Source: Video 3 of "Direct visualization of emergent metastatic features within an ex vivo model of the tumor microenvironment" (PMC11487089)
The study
The authors built the 3MIC, a culture chamber open to fresh medium on one side only. A layer of "consumer" cells on the top coverslip uses up oxygen and nutrients, so small 3D tumour spheroids embedded in extracellular matrix below experience different metabolic conditions depending on their distance from the opening. Spheroids are imaged live.

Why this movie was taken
It is part of the analysis of how cells are arranged within spheroids over time. Two panels, labelled Normoxia (left) and Ischemia (right), each show one spheroid. Nuclei carry H2B-YFP, shown in black; purple lines and points are a computed Delaunay triangulation joining neighbouring detected nuclei, not a biological structure. The cells are probably Lung KP (mouse lung adenocarcinoma), and possibly only some are labelled; the caption says neither. Whether Normoxia means no consumer cells or a position near the opening is not stated. The printed clock runs from 00:00 to 72:00 (read as hours) over 145 frames, about 30 min apart. No scale is given.

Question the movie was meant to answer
How does local cell density, measured from the areas between neighbouring nuclei, behave over time in each condition?

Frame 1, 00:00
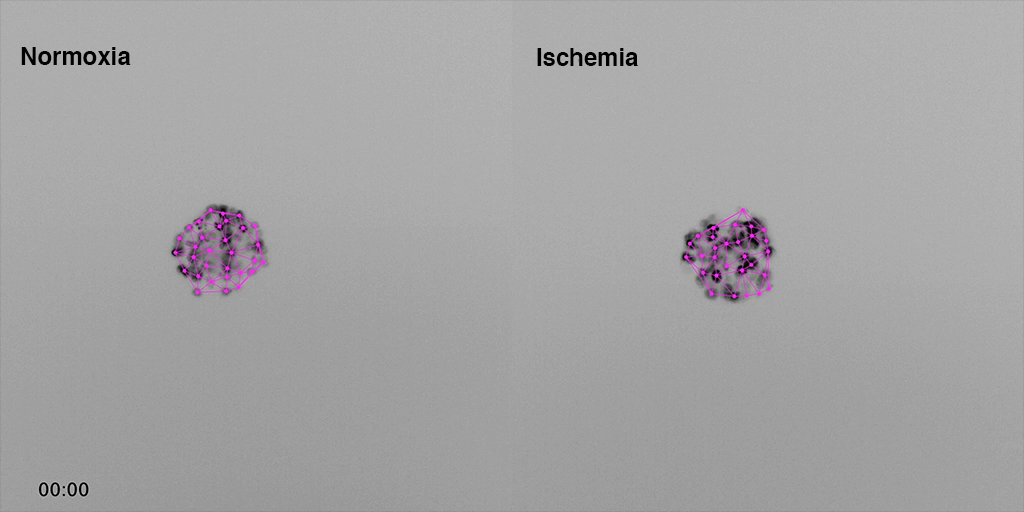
Each spheroid is a ball of tumour cells, probably mouse lung adenocarcinoma, held together by cell–cell adhesion and embedded in extracellular matrix that the cells can grip, remodel and invade. In epithelial tumour clusters generally, cohesion and cortical tension keep the surface round, while division, cell swelling and outward migration expand or loosen it. Supply of oxygen and nutrients, and removal of acid and lactate, can shift that balance. In the 3MIC, consumer cells deplete the medium away from the opening, so the experiment asks whether ischemic cells stay packed or move apart compared with well-supplied ones.

Both spheroids begin compact, similar in size and with closely spaced nuclei; H2B-YFP marks chromatin, so it reports where nuclei sit but not cell borders or metabolic state. About thirty nuclei are detected in each, and none lies clearly detached in the surrounding matrix, so neither tumour has visibly begun to disperse. The ischemic spheroid has a slightly more uneven edge, but one frame cannot tell early loosening from ordinary variation in how the cluster formed. Gaps between nuclei could hold cytoplasm, unlabelled cells or nuclei out of focus, so the triangle areas give apparent nuclear spacing in projection rather than true cell density.

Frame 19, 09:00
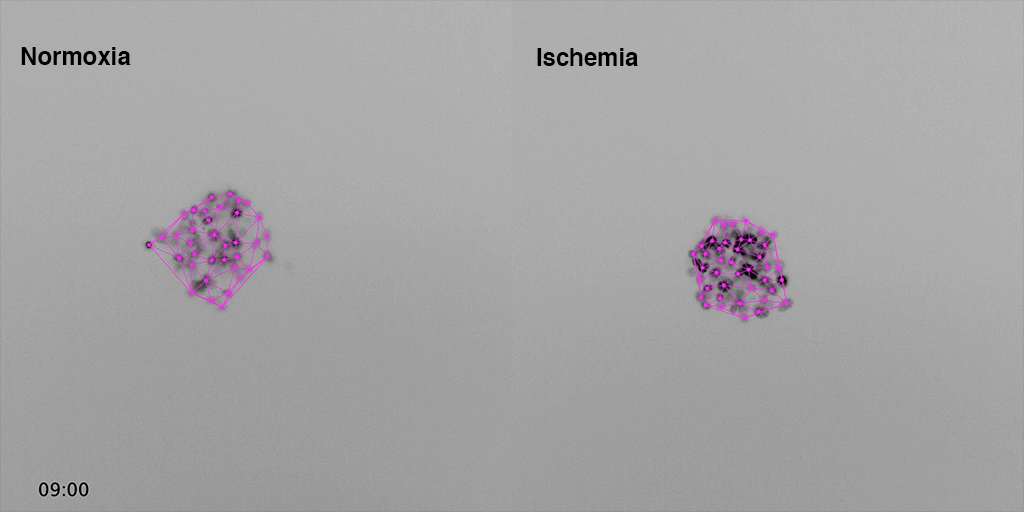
The normoxic spheroid has begun to expand and push out a cell, while the ischemic one is still cohesive. On the normoxic flank, one nucleus moves outward, mostly in one step between 04:00 and 04:30, then hardly advances. By 09:00 other nuclei have spread out behind it, so it is less isolated. This fits a cell pulling itself into the matrix by actin-driven protrusion and integrin adhesion while neighbours follow, although H2B-YFP cannot show protrusions or whether contacts persist. The rest of this cluster also widens, but more nuclei are detected at the same time and the typical triangle area hardly changes. The tumour is therefore spreading or growing without clearly loosening; only the long triangles reaching the outlying nucleus suggest wider spacing.

The ischemic spheroid rounds up over the first hours, so its uneven starting edge was probably not early loosening. It then enlarges slightly, with more nuclei detected but still tightly packed. Division could contribute, as could nuclei coming into focus, since the signal fades and recovers in between. Low oxygen and nutrients have therefore not triggered visible dispersal so far; depletion may still be building, or the response may be slow.

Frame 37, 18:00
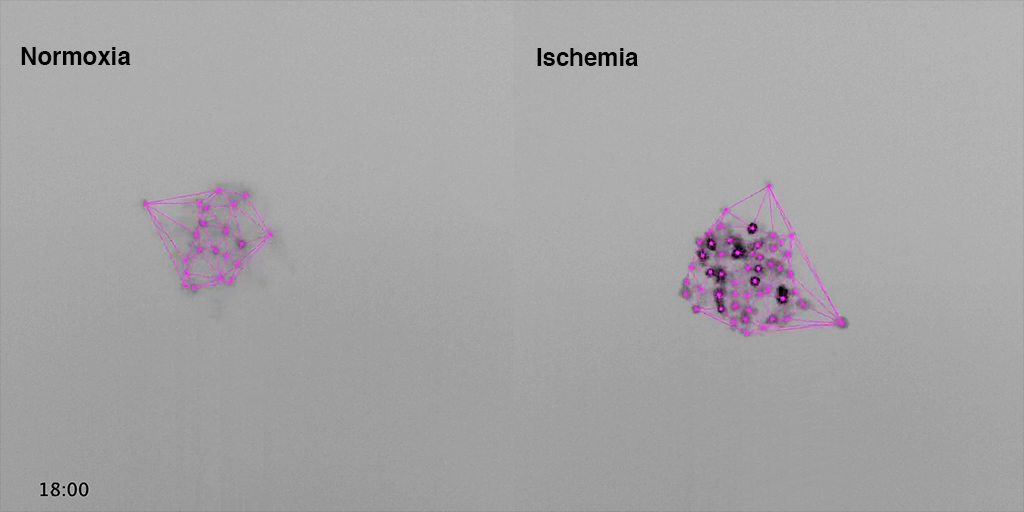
The ischemic spheroid now begins to release cells from its edge, so its cohesion through 09:00 was a delay rather than a lasting state. One nucleus stands clear of the margin by 10:30, then advances slowly, with a further step after 16:30. A second leaves another side from about 12:00, moves mostly before 15:00, then nearly stalls. Such stop-and-go movement suggests individual cells pulling on matrix and probably loosening contacts with neighbours, though tethers would be invisible here. The timing fits a response to building depletion, but does not prove it. The remaining cells stay together in a modestly larger body whose typical spacing has not changed, because more nuclei are detected as it widens; only the long triangles to the two leaders suggest loosening.

The normoxic spheroid shows no lasting further expansion. Its early outlier slips back toward the margin by 10:00-10:30. A nucleus, possibly the same one, then moves out along that flank by about two nuclear diameters between 12:00 and 13:00 and stays there. After that its nuclei fade and blur, probably through focus loss, so fewer are detected and the larger triangles do not establish lower cell density.

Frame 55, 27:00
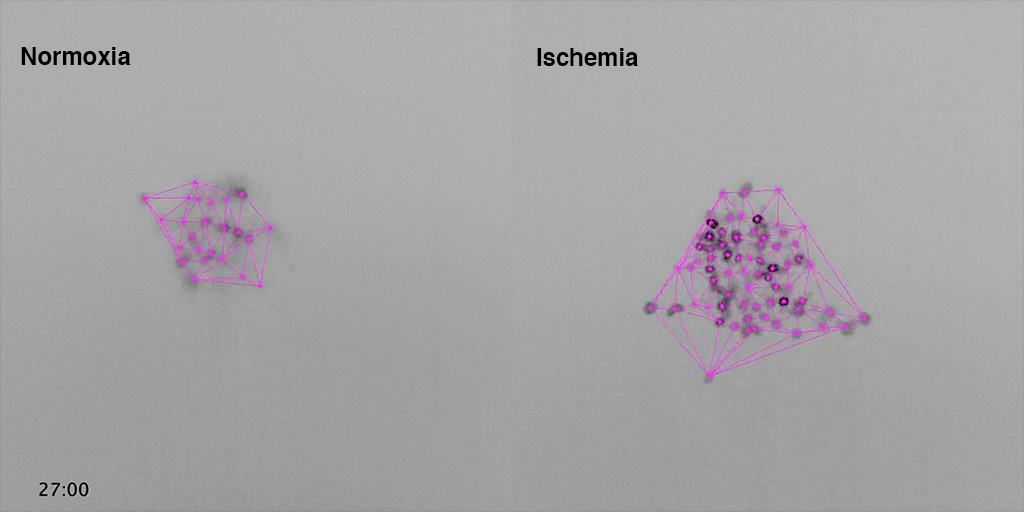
The ischemic spheroid has shifted from releasing single cells to dispersing on several sides. On one flank the first leader creeps about two nuclear diameters farther out, and by 24:00-27:00 a file of nuclei links it to the body. This suggests followers using matrix the leader has opened or staying adherent to it, although contacts are invisible here. On the opposite flank a pair moves out from about 21:00. Another cell leaves a third side after 22:30, fastest before 24:00, and by 27:00 stands alone. The other early leader stays stalled while a neighbour draws level with it.

Within the body, typical triangle areas remain close to their starting values, so loosening is still confined to the margin: cells leave before those behind them spread apart. Migration probably drives the outward spread. Detected nuclei rise from about 50 to 70 over the interval, which may reflect division or less overlap as the mass widens. Deepening depletion remains a plausible but untested trigger.

The normoxic cluster stays nearly the same size, its outlier fixed. Some nuclei sharpen again by 27:00, supporting focus loss rather than cell loss earlier.

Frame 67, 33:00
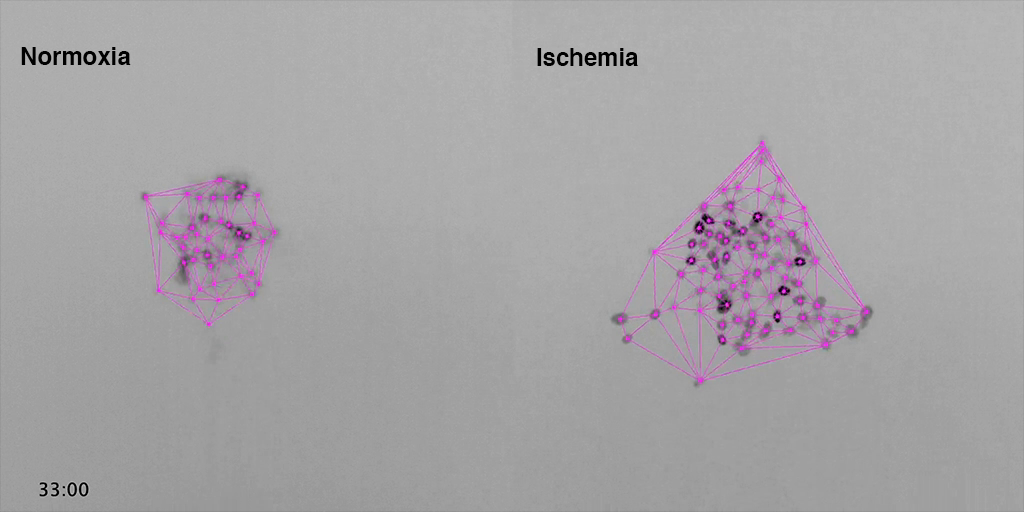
The ischemic spheroid opens a fourth front on the side that had stayed flattest. A blurred nucleus at that margin moves out from 28:00 and forms an apex by 29:00. It then advances in smaller, uneven steps, with several nuclei strung behind it by 33:00. A leader with trailing cells recurs here, as if followers use its track or stay attached. On the flank where the pair had emerged, the foremost cell moves fastest before 29:00. A third nucleus becomes distinct there by 28:30 and later lies beside it; division and separation of overlapping nuclei are both possible. The lone cell and the opposite leader hardly advance, though nuclei fan out behind that leader, so migration remains local and intermittent. The body now begins to loosen as well: typical triangle areas rise by about a seventh during this interval, the first increase away from the margin. This is consistent with weakened cohesion.

The normoxic cluster extends modestly at one margin, its outlier still fixed. The distant point detected at 31:00-32:30 is not a sudden escape: a faint smudge, probably an unfocused cell, was already nearby.

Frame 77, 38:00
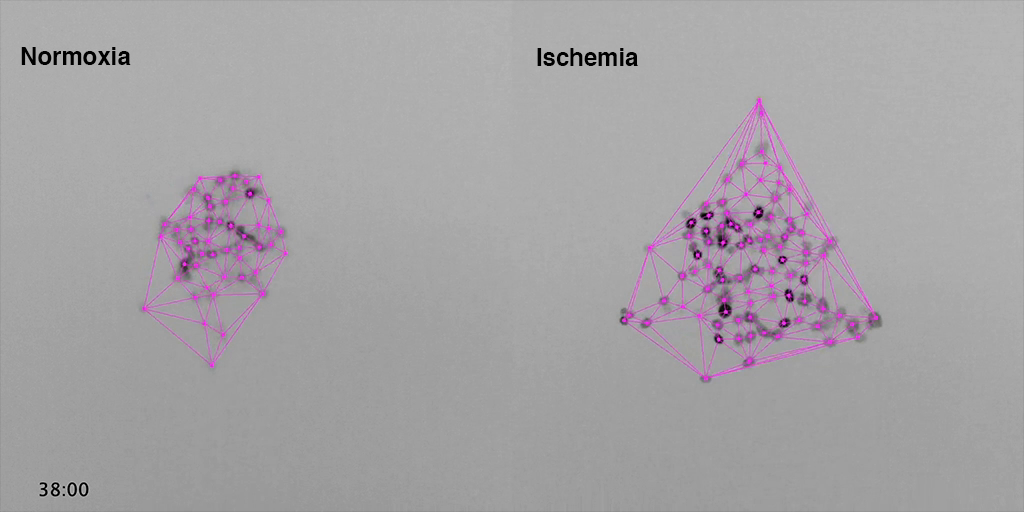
The ischemic spheroid keeps dispersing, mainly along its newest front. That leader advances throughout, with its largest gain late, while its followers lag and the gap widens. The cell therefore seems to be pulling ahead on its own, though a contact or tether would be invisible. Its smeared nucleus could be stretched by squeezing through matrix or simply out of focus. The lone cell stays nearly fixed while a second nucleus leaves the body beside it, moving just over a nuclear diameter, and the opposite leader edges outward.

On the flank with the pair, the foremost cell probably divides. Its H2B-marked chromatin is rounded at 35:30, compact and dark at 36:00-36:30, and separated by 37:00, as expected from condensation and segregation. Three small bodies rather than two then lie there, so an overlapping neighbour is likely and abnormal segregation or nuclear breakup is not excluded. If it is a division, invading cells can still proliferate here and add to the rising nuclear count.

The normoxic cluster also extends: the earlier faint smudge is now tracked as its farthest cell, and another edge cell moves out until 36:30, then slips back slightly. The old outlier loses detection after 35:30, but a faint trace persists, so it probably defocused rather than retracted.

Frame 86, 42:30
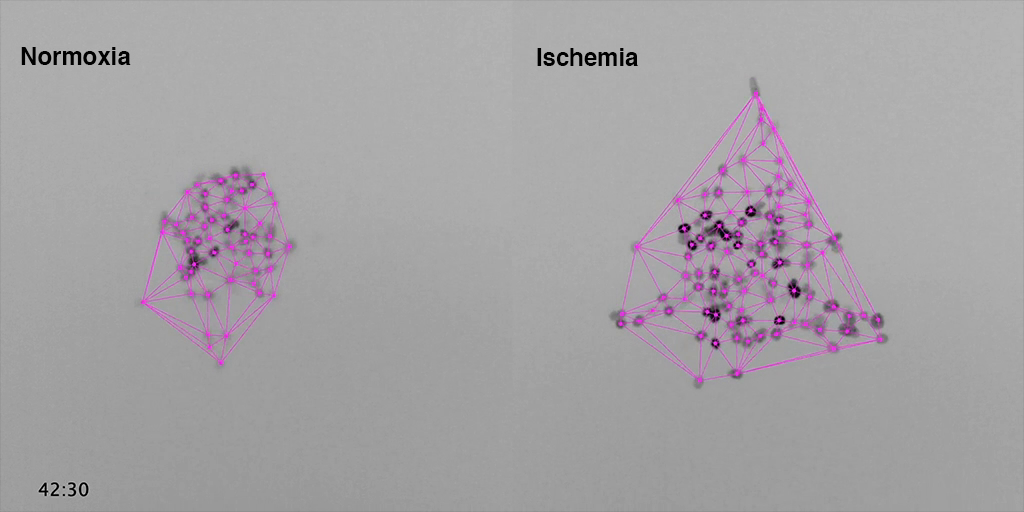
The ischemic spheroid is turning its newest front into a trailing file. The leader slows, while a follower jumps outward before 39:00 and others string in behind it, closing much of the gap. This weakens my suggestion that the leader was pulling away alone: followers are probably using its track or still attached. The leader's smear now lies along its direction of travel, favouring a nucleus stretched by tight matrix, although overlap or blur could mimic this.

On the flank where the first leader emerged, opposite the dividing cell, a rear nucleus advances steadily and passes the nearly static foremost cell around 40:00, so the lead position is not fixed. The three small nuclei at the division site stay together. Beside the lone cell, the second nucleus shifts toward it and slightly outward. Within the body, a large, dense nucleus, single and round for several hours, is replaced by two small adjacent ones between 40:00 and 41:00. This is probably another division, although two nuclei overlapping for that long is possible, so migration and proliferation seem to continue together.

The normoxic cluster barely changes, its outermost cells shifting only slightly.

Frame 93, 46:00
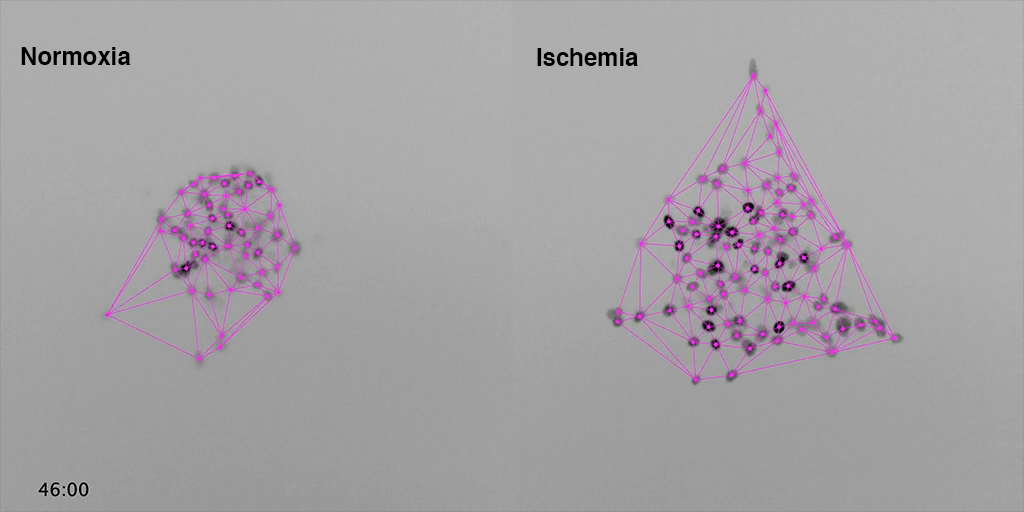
The normoxic spheroid now lets one flank cell migrate well clear, its most decisive single-cell advance so far. The cell covers about three nuclear diameters by 45:00, then stops. No labelled follower enters the gap and the body stays compact, so this looks like one motile cell rather than general loss of cohesion. The large triangles behind it reflect that single advance. It also shows that ischemia is not strictly required for invasion here, although dispersal remains far greater in the ischemic cluster.

The ischemic leader keeps advancing slowly, its nucleus still drawn out along the direction of travel. Another nucleus stays close behind and the file stretches rather than breaking, consistent with followers sharing its track. On one flank the foremost cell gains roughly a nuclear diameter, while the opposite pair barely moves. Strongly labelled nuclei at the body's margin also shift outward, one becoming elongated, so internal cells are probably still rearranging as the mass spreads. No division is clear in this interval.

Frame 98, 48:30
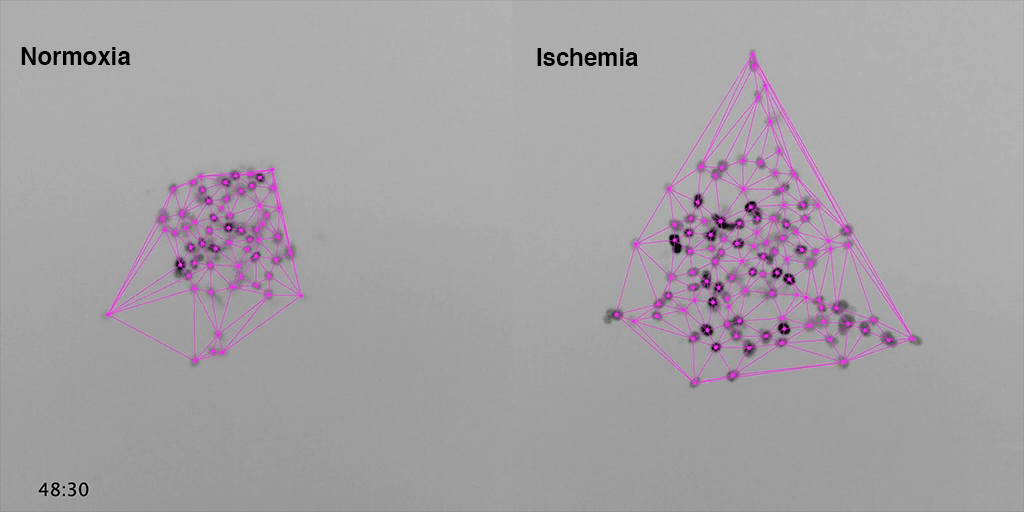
The ischemic spheroid keeps spreading by intermittent migration, while cells inside it also exchange places. On the first leader's flank, the foremost cell moves about a nuclear diameter outward, mostly before 47:00, and several trailing cells follow. The leader of the file gains less, mainly after 47:30; its drawn-out signal now carries two detections, so it may be one stretched nucleus counted twice or two cells in line. A large, dense signal in the body gives way to smaller adjacent nuclei at 47:00, but two dark nuclei had merged there at about 45:30, so overlap is likelier than division. Two strongly labelled nuclei at the margin, separate at 46:00, steadily converge until they touch or overlap by 48:30. Such rearrangement shows that cells do not simply drift apart.

The normoxic body stays compact. Its far cell edges out, then returns by 48:30, perhaps because its grip is unstable or a rear attachment recoils. A faint edge cell elsewhere moves modestly outward after 47:00.

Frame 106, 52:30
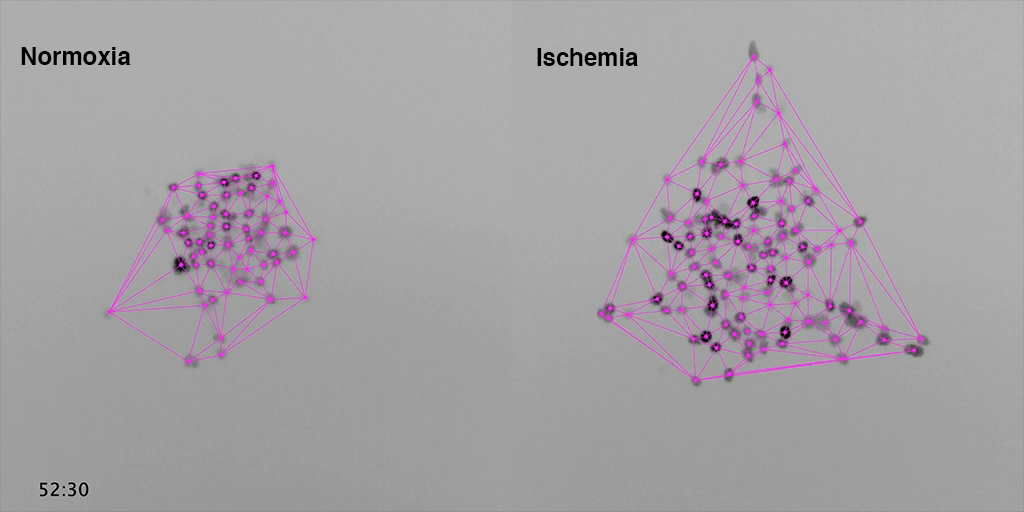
The ischemic file now carries the fastest movement seen so far. A follower leaves the body's margin after 48:30 and runs about six nuclear diameters up the track by 51:00, closing in behind another follower and the tip, then slips back one to two diameters by 52:30. Meanwhile the tip creeps out by less than one diameter. So easy a run fits a path already opened by the cells ahead, with the tip setting the limit. On the first leader's flank, the second cell advances about two nuclear diameters and draws level with the foremost one, which gains less. The front position therefore seems not to belong to a specialised leader. Between these two fronts, a margin cell begins to step outward, mostly after 51:00.

The two strongly labelled margin nuclei overlap at 49:00, then come apart by 50:30 and sit clearly separate by 52:30. This supports rearrangement: contact was transient, perhaps as cells slid past each other. No division is unambiguous.

The normoxic body stays compact and its far cell is stationary. The edge point newly detected at 52:30 lies close to a faint smudge present since 48:30, so it is probably an unfocused cell, not a sudden escape.

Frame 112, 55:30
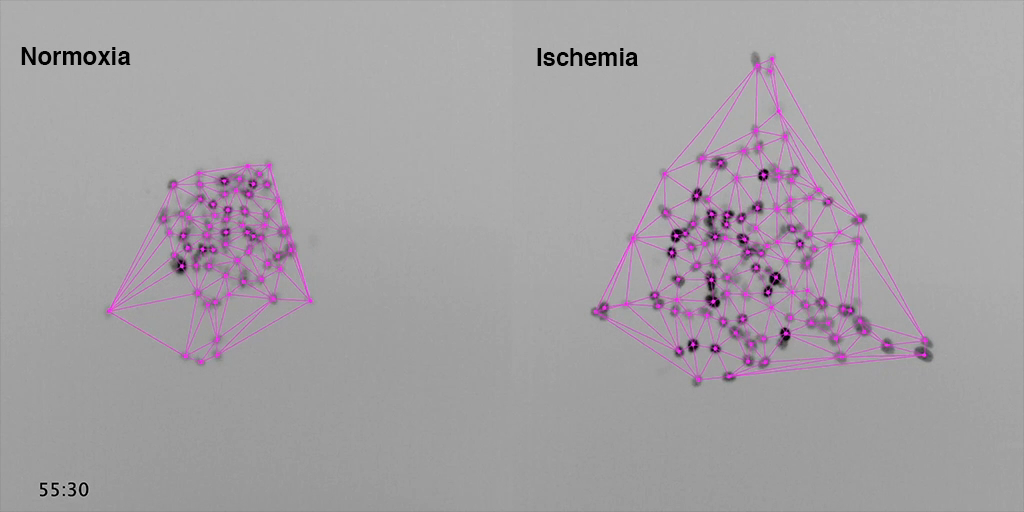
The ischemic spheroid shows that its invading file is not committed to moving outward. Two followers behind the tip reverse together, travelling about four nuclear diameters back toward the body, mostly between 53:00 and 54:30, and leaving a wide gap. One of them had run up this track only hours earlier, so the same path carries cells both ways. Movement over hours fits crawling back along the opened track, or slow contraction toward cells behind, better than elastic recoil, which would usually finish within minutes. The tip nucleus slips back slightly after 54:30, while a neighbour beside it creeps forward until they are level.

A strongly labelled nucleus moves outward from the body toward this front after 54:00, against the retreating followers. The foremost pair on the first leader's flank gains only modestly, and the margin cell that had begun stepping out stalls. Within the body, clumped nuclei spread apart.

The normoxic body stays compact and its far cell stationary. One outlying nucleus resolves into two at 53:30; a second nucleus had approached it by 52:00, so separation after overlap is likelier than division. An edge cell loses detection at 55:00, but a faint trace persists, so it probably defocused.

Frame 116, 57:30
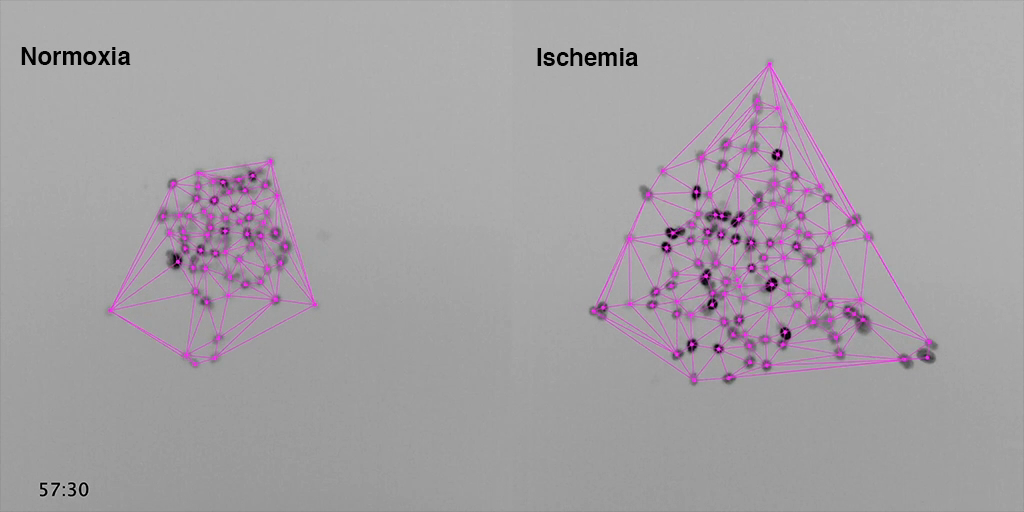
The ischemic file keeps retreating, and the reversal now reaches its tip. A faint follower just behind the tip moves back between 55:30 and 56:30. The drawn-out tip nucleus then drops about three nuclear diameters between 56:30 and 57:00 and joins it, leaving the neighbour that had drawn level as the sole lead cell. This step is sharper than the followers' earlier retreat, so lost grip followed by rear contraction or recoil is possible, though half-hour sampling cannot exclude crawling. The strongly labelled nucleus meanwhile continues toward the file, fastest before 56:00.

Elsewhere, invasion proceeds. A trailing cell catches up with the foremost pair on the first leader's flank, slowing as it nears them, and a margin cell on the opposite side steps outward before 56:00, then nearly stalls. Two strongly labelled body nuclei converge and overlap by 57:30.

The normoxic body stays compact. Its recently resolved pair of outlying nuclei stays separate and nearly still, so two cells sit there.

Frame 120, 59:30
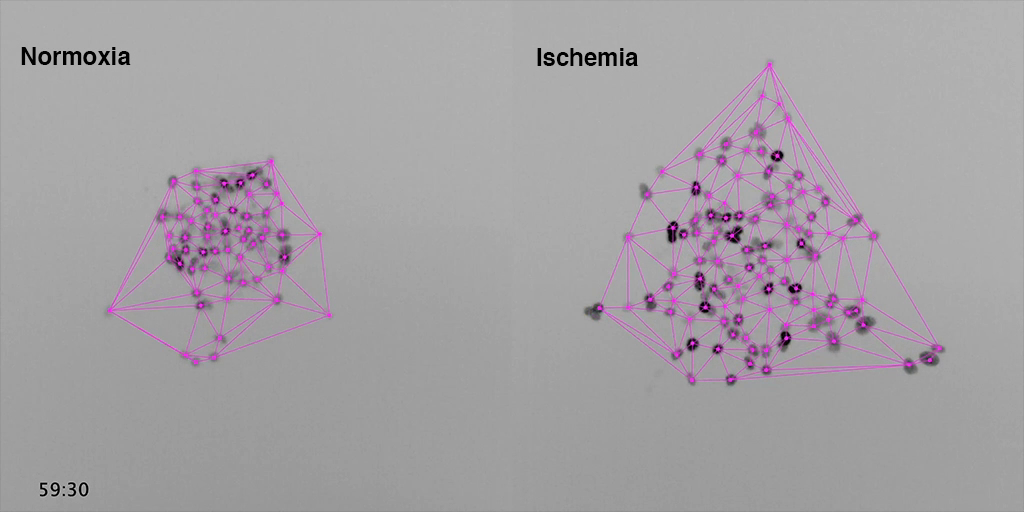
The ischemic file is still withdrawing: its drawn-out tip nucleus retreats about two more nuclear diameters, mostly between 58:00 and 59:00, and rounds up. Continued movement over hours favours backward crawling or slow contraction over a single recoil, and rounding suggests relief from tight matrix or traction. The neighbouring lead cell stays fixed, so it is probably not being dragged back by these cells. A faint nucleus becomes distinct in the vacated track at about 59:00, possibly unmasked by the retreat.

On the first leader's flank, the three outermost cells edge outward together by about half a nuclear diameter. In the body, the two nuclei that had just overlapped separate by 58:00 and move steadily apart, so they crossed paths and did not divide. Two margin nuclei meanwhile converge and overlap, so internal exchange continues.

The normoxic body stays compact, although one outlying cell migrates outward by about a nuclear diameter, mainly after 58:30. The edge point detected from 58:00 matches an earlier faint smudge, not a new escape.

